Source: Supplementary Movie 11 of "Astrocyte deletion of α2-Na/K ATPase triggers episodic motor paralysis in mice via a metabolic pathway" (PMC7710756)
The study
Mutations of this pump cause familial hemiplegic migraine. The authors delete it in astrocytes (mGFAP-Cre; floxed Atp1a2) and study behaviour, cortical activity and metabolism.

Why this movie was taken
Unanaesthetised, head-fixed mice were imaged through plexiglass windows on the intact skull in 90-min sessions between P27 and P62, to look for unprovoked cortical activity. This one is a knockout carrying Thy1-GCaMP6f. "sCSD7" is the authors' label for the recording (sCSD: spontaneous cortical spreading depression). Left: change in total hemoglobin (Tot. Hgb, µM), from reflected light. Middle: neuronal calcium (Neur. Ca, GCaMP6f, ΔF/F). In both, red is above zero, blue below, white near zero; the view is of the dorsal cortex, orientation not stated. Right: EEG (V) from one screw in the right hemisphere, against time in ms, axis 0 to 6×10^5 (600 s). Playback is 10× real time. No scale bar.

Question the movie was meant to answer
Do hemoglobin, neuronal calcium and EEG change during this recording, where and when, and how do the three relate in time?

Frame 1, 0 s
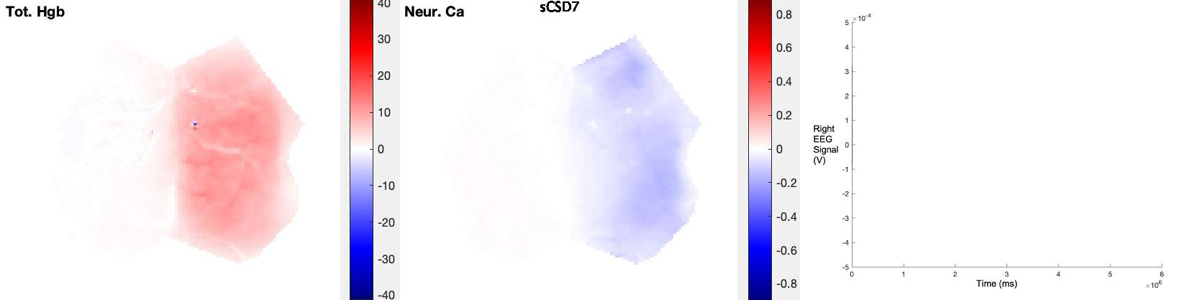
The system is the awake mouse cortex, where neurons, astrocytes and blood vessels jointly keep excitability in check. Each burst of firing releases K+ and glutamate. Astrocytes normally help clear both, with α2-Na/K ATPase pumping K+ inward and maintaining the Na+ gradient that drives glutamate uptake; cortical astrocytes from heterozygous α2 mutant mice clear both more slowly (PMC4967947). Local vessels usually dilate as activity rises. Without astrocytic α2, clearance should be weaker, so a local surge could more easily become a spreading depolarization: a slow wave of near-complete depolarization, followed by electrical silence and a vascular response. The recording tests whether this arises unprovoked, with GCaMP6f reporting neuronal calcium, total hemoglobin reporting blood volume, and EEG reporting synchronous electrical activity near one right-sided screw.

The two hemispheres already differ. One sits near its reference in both maps, while the other holds roughly 3–11 µM extra hemoglobin (about 7 on average) and a GCaMP6f signal about 0.03–0.15 below zero, broadly and up to the midline, with no wavefront. This does not show hyperemic, quiet cortex: zero is each point's own average over the whole recording, so only changes over time can be compared between hemispheres, not levels. Extra hemoglobin can also absorb fluorescence, mimicking lower calcium. The EEG has no trace yet, so it cannot decide.

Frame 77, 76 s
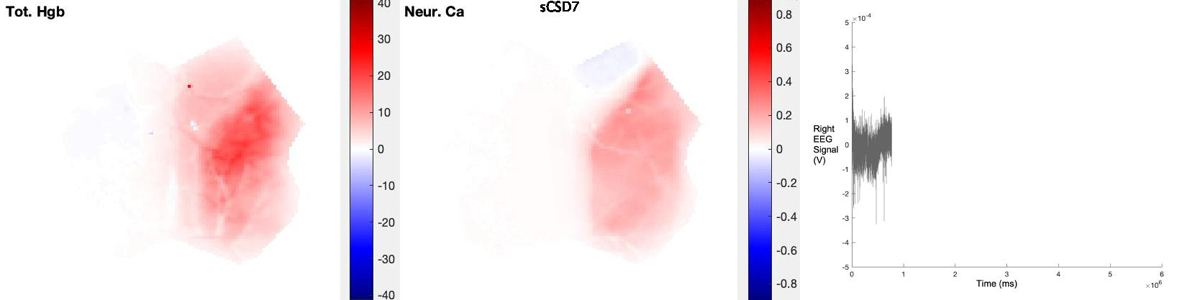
A spreading depolarization has started in one hemisphere. Neurons at its lateral edge raise their calcium at about 25 s, and by 76 s the rise covers most of that hemisphere, sparing one far corner and fading toward the midline. A second patch at the lateral edge, present by about 50 s, soon merges, perhaps wave arriving from beyond the window. If the hemisphere's visible part is about 4 mm wide, the front moves at roughly 4–5 mm/min, as expected for K+ and glutamate depolarizing neighbouring cells; weak astrocytic clearance probably helps. Induced waves ran at 3.9 mm/min in wild-type and 5.4 mm/min in heterozygous α2-mutant mice (PMC3121757), but without a scale bar this speed cannot choose between them.

Vessels respond in two steps. At the leading edge of the calcium wave blood volume first dips, typically by 1–2 µM and by about 5 µM in mid-lateral cortex, which suggests brief constriction. It rebounds within about 10 s and peaks 13–21 s after the front passes, locally near 22 µM, and is already easing near the origin. Hypoperfusion before hyperemia is also described for spreading depression in rats (PMC11505892). Since extra hemoglobin would dim GCaMP6f, and the dip is too small to brighten it this much, the calcium rise is not an absorption artifact.

The EEG shows sharp transients near 47 and 61 s and, from about 50 s, an upward baseline shift with slight narrowing, not silence.

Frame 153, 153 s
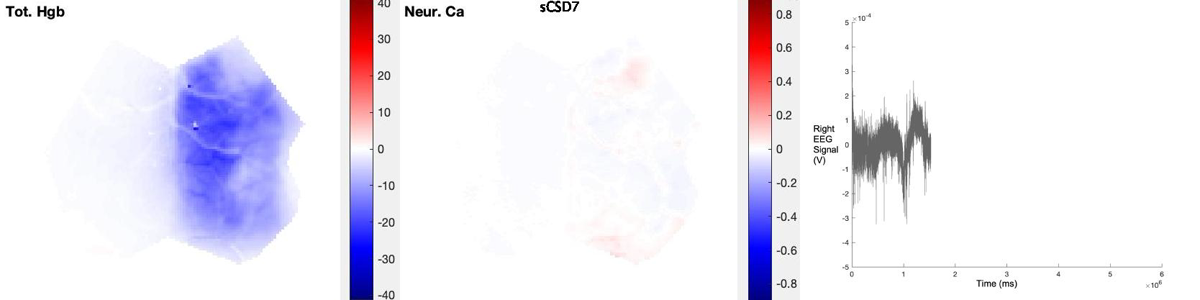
The depolarization finishes crossing the hemisphere, then the vessels constrict. Between about 80 and 95 s the wave invades the spared corner, where GCaMP6f peaks highest, locally near 0.55 at 91–95 s. Calcium then declines as neurons presumably repolarize and extrude it. One exception is the end opposite that corner, where the signal rebounds slightly between about 110 and 127 s, from roughly 0.04 to 0.07, just as blood volume collapses there; less absorption could explain so small a rise. At about zero by 153 s, calcium is still above the opening level, so recovery is incomplete.

Hemoglobin falls as calcium is still declining, going negative from about 101 s at the end opposite the corner. The deficit does not follow invasion order: cortex near the wave's origin turns negative about 70 s after the front, late-invaded cortex about 40 s after it, so medial cortex is deepest by about 144 s while the lateral rim and the corner lag. Medial blood volume reaches about −16 to −19 µM, some 25–29 µM below its opening value, consistent with post-CSD oligemia. Large surface vessels remain paler, so the loss is probably mainly in smaller vessels. The other hemisphere dips by only about 1 µM, briefly 2 µM near 144 s.

The EEG swings negative from about 92 s to a trough near 100 s, overshoots at 118–136 s and returns near 140 s; its fast activity is about a quarter narrower than at the start. This fits a filtered depolarization shift and partial depression, though movement is possible. Its timing suggests a screw near late-invaded cortex.

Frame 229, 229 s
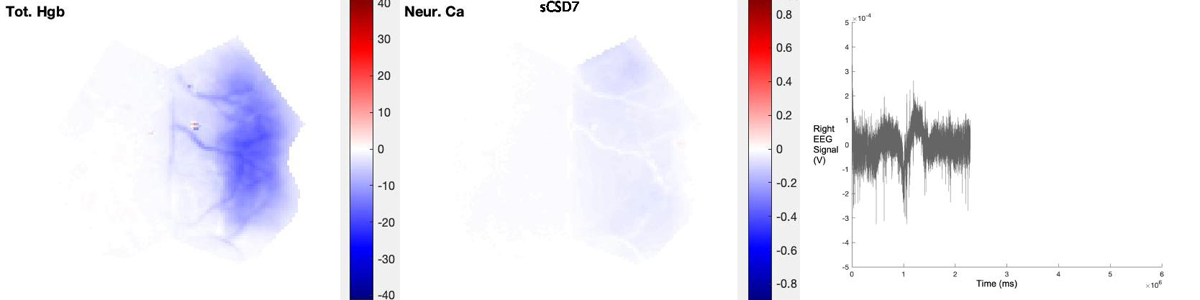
The invaded hemisphere is repolarizing while its vessels stay constricted, with the deepest blood-volume deficit moving laterally. Near the midline, hemoglobin climbs from about −16 µM to about −5 µM by 229 s, while lateral cortex bottoms at roughly −15 µM on average (locally −24 µM) around 178–191 s and then eases slowly. Medial cortex bottomed some 40 s earlier, so the deficit itself passes from medial to lateral, against the direction of the wave. A later or longer constriction near the origin, weaker medial depolarization or better collateral supply might explain this.

Surface vessels near the midline now show a larger deficit than the tissue they cross, so the loss is no longer mainly in small vessels; large arteries may remain narrowed, or veins underfilled.

Neuronal calcium settles slightly below zero, to about −0.03, still well above its opening level of about −0.08, the last residual fading in one far corner by about 204 s. The EEG baseline stays at zero, and fast activity widens to about nine-tenths of its starting amplitude, with sharp deflections returning. Most electrical recovery thus precedes vascular recovery, and no second wave appears.

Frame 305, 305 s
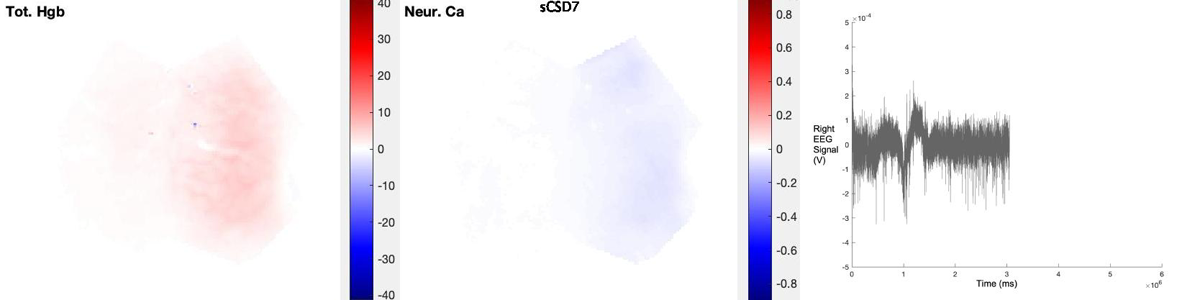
The constricted vessels now relax and the invaded hemisphere refills. Medial cortex had already regained most of its volume, so the main change is lateral, where hemoglobin climbs from about −12 µM at 229 s to zero by about 267 s. Blood volume turns positive first at one end of the hemisphere, by 254 s, with large surface vessels and the lateral rim lagging. By 305 s it is roughly +0.5 to +5 µM, about 2.6 on average. This is not renewed hyperemia: it is still below the opening 3–11 µM, and no calcium wave precedes it. Vasoconstrictor signals left by the depolarization are probably being cleared. The other hemisphere gains under 1 µM, so any systemic or arousal component is small.

Neuronal calcium barely moves. It dips to about −0.04 near 260 s and then starts to rise, remaining above its opening −0.08. The dip is mainly lateral, where vessels are refilling most, and hemoglobin absorption is enough to explain it, so it need not mean less firing.

The EEG baseline stays flat, with fast activity sustained and frequent brief negative deflections. Synchronous activity has resumed, although movement could contribute to the deflections. Blood volume crosses zero over 100 s after the EEG baseline settled.

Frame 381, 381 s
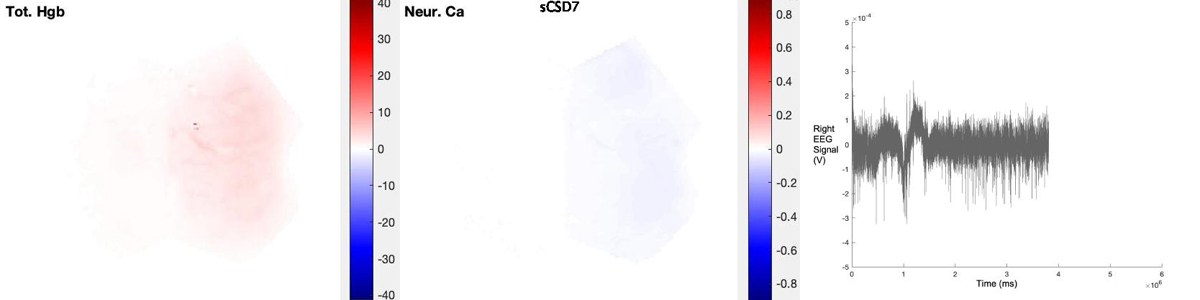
The invaded hemisphere has stopped refilling and settled at a plateau, with no second depolarization. Its average hemoglobin wavers around +1 to +3 µM, still below its opening average of about 7 µM, so some vascular tone probably outlasts the oligemia, unless the opening state was itself raised. The other hemisphere shifts in the same direction, both being higher near 330 s and lower near 343 s, so these swings look shared, probably from arousal or systemic blood pressure rather than a new local event. Near the midline, the surface vessel that lagged at 305 s now matches or slightly exceeds the tissue it crosses, so the larger vessels have refilled too.

Neuronal calcium stays diffusely low but moves from about −0.035 to −0.02, with no front. Hemoglobin changes too little to explain most of this, but so slow a change is only weak evidence of more firing.

The EEG keeps a flat baseline and wide fast activity. Its brief negative deflections continue without matching calcium waves, suggesting ordinary synchronous activity or movement rather than renewed spreading depolarization.

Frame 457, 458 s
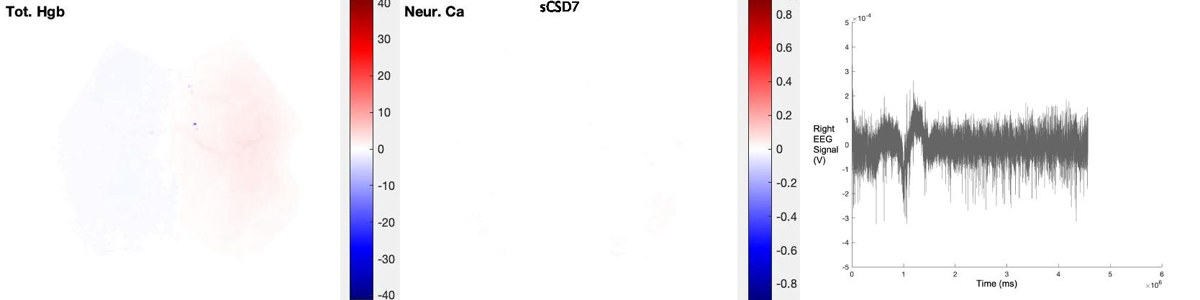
The cortex stays repolarized through this interval, and any remaining change is slow and diffuse. Neuronal calcium across the previously invaded hemisphere climbs evenly from about −0.02 to zero, with no front. It now sits roughly 0.08 above its opening level, but a change this gradual could be slow recovery of firing or indicator drift. Hemoglobin absorption alone does not explain it: brief hemoglobin swings lower the signal only about 0.002–0.003 per µM in either hemisphere, too little for the climb.

Blood volume swings by about 1–2 µM in both hemispheres together, higher near 402 and 433–442 s and lower near 396, 428 and 457 s, so the swings are probably systemic or arousal-related. Beneath them, the invaded side loses volume slowly, from about 2 to 1 µM, while the other barely drifts, so mild one-sided constriction may be developing again.

The EEG keeps its baseline and wide fast activity. A sharp negative deflection near 435 s reaches about −3×10⁻⁴ V as hemoglobin is rising in both hemispheres, and no calcium wave follows, so movement or arousal is likelier than another depolarization.

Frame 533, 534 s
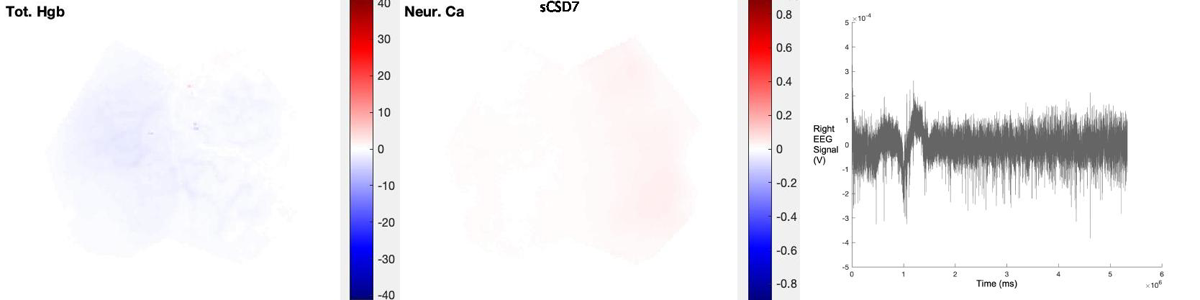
The cortex shows no second spreading depolarization, but resting blood volume and calcium have not returned to their starting levels. Neuronal calcium in the previously invaded hemisphere rises from about zero to +0.02, reaching +0.03 laterally, without a moving front. The other hemisphere barely changes. Calcium dips a little when hemoglobin is high near 490–496 s and rises as it falls, so absorption probably shapes these wiggles, but the slow climb is too large for it and fits recovering activity or drift.

Vessels keep fluctuating in both hemispheres, pointing to arousal or systemic pressure. The invaded side swings from about +2 µM near 461 s to near zero at 483 s, back to about +2 µM near 492 s, then slightly below zero by 534 s, some 7–8 µM under its opening average. The other hemisphere is also at a low then, so that low is mostly shared, on top of the invaded side's slow loss.

The EEG keeps its baseline and wide fast activity, now as broad as at the start. A brief two-sided spike near 461 s reaches about −3.8×10⁻⁴ V during a shared hemoglobin rise, but no calcium wave follows, favouring movement or a short discharge.

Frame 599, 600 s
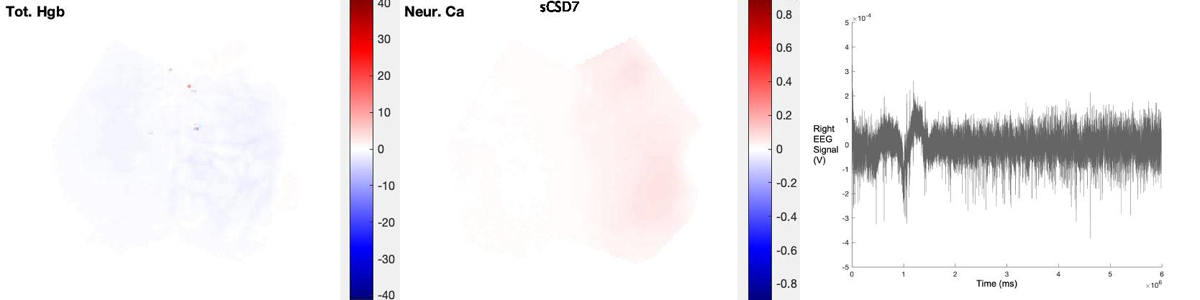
The cortex ends the recording repolarized, with no second spreading depolarization, but the invaded hemisphere has not returned to its starting state. Its neuronal calcium keeps rising without a front, to about +0.03 on average and nearly +0.06 laterally, while the other hemisphere stays near zero. That one-sidedness argues against purely global indicator drift. Calcium also stays high at 578 s, when hemoglobin is relatively high, so absorption cannot explain the whole rise. Raised firing or slow calcium handling is possible.

Vessels in both hemispheres swing together. Both sit low until 544 s, then refill abruptly within about 5 s, by roughly 2 µM on the invaded side and 1.5 µM on the other, a few seconds after a brief negative EEG deflection near 540 s. A sudden shared change like this points to arousal or movement. Both are high again near 576 s and low by 600 s. The invaded side spans only about −1 to +2 µM, still some 8 µM under its opening average at the end.

The EEG holds its baseline, and the deflection has no matching calcium wave. Electrical recovery thus largely came first, with blood volume and calcium remaining altered.

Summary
Cortical neurons stay excitable only while K+ and glutamate are cleared, partly by astrocytes using α2-Na/K ATPase. In this knockout, one hemisphere underwent a single unprovoked event consistent with spreading depolarization. Neuronal calcium rose at the lateral edge at about 25 s, with a second patch by about 50 s, and crossed the hemisphere by about 95 s, peaking locally near 0.55 in the last-invaded corner at 91–95 s. Blood volume dipped briefly at the front, then rose behind it, to about 22 µM at most. It fell below zero from about 101 s, deepest medially near 144 s and laterally near 187 s, averaging −15 to −18 µM in each and locally −24 µM, probably through constriction. The EEG shifted up, swung negative at 92–106 s, overshot and settled by about 150 s, with fast activity at about nine-tenths of its amplitude by 229 s. Medial vessels refilled first and lateral ones mainly at 229–267 s. Afterwards both hemispheres showed shared hemoglobin swings, while the invaded one slowly lost blood volume again and its calcium crept up to about +0.03 (+0.06 laterally) by 600 s. No second wave followed.

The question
All three change. In one hemisphere, the calcium wave leads (25–95 s), hemoglobin dips with the front and peaks 13–21 s behind it (distinct by 51 s), then falls into prolonged deficit (from about 101 s; 153 s frame) before refilling (305 s). The EEG deflects during late invasion and regains its baseline over 100 s before blood volume does. The other hemisphere has no wave, only hemoglobin changes of 1–2 µM. The movie answers the calcium–hemoglobin sequence clearly, and the EEG relation only partly: one screw of unstated position, probably high-pass filtered, cannot show DC depolarization or map silence. The EEG timing suggests that the invaded hemisphere is the right. Zero in both maps is each point's average over the recording, so levels cannot be compared between hemispheres. One animal without a control cannot establish that α2 loss caused the event.

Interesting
1. Calcium appeared at two places on the lateral edge, about 20–25 s apart. In the paper's sCSD5 movie, with the same window outline and vessel pattern, the wave appeared at the same two places, also about 25 s apart. This favours a fixed source or entry route over two chance ignitions. Fairly sure of the pattern, unsure whether the source lies outside the window; wider lateral imaging with extracellular K+ or glutamate sensors would test it.

2. Blood volume bottomed and refilled medially before laterally, although the wave began laterally: the deficit came about 70 s after the front near the origin, but about 40 s after it in late-invaded cortex. Longer hyperemia near the origin, collateral supply or weaker medial depolarization could explain this. Fairly sure of the order; two-photon measurement of arteriole diameter and flow, alongside local DC potential, would separate these.

3. Calcium in the invaded hemisphere ended about 0.11 above its opening level (nearly 0.2 laterally), while hemoglobin ended about 8 µM below its own. Absorption accounts for only about 0.02 of the calcium change. In sCSD5, calcium in the same hemisphere slowly fell by about 0.09 over the 8 min before the wave, so the low opening level here may be a pre-wave state rather than a normal baseline. Moderate confidence in the changes, low in the cause; longer records between waves, hemoglobin-corrected fluorescence and unit recordings would test it.

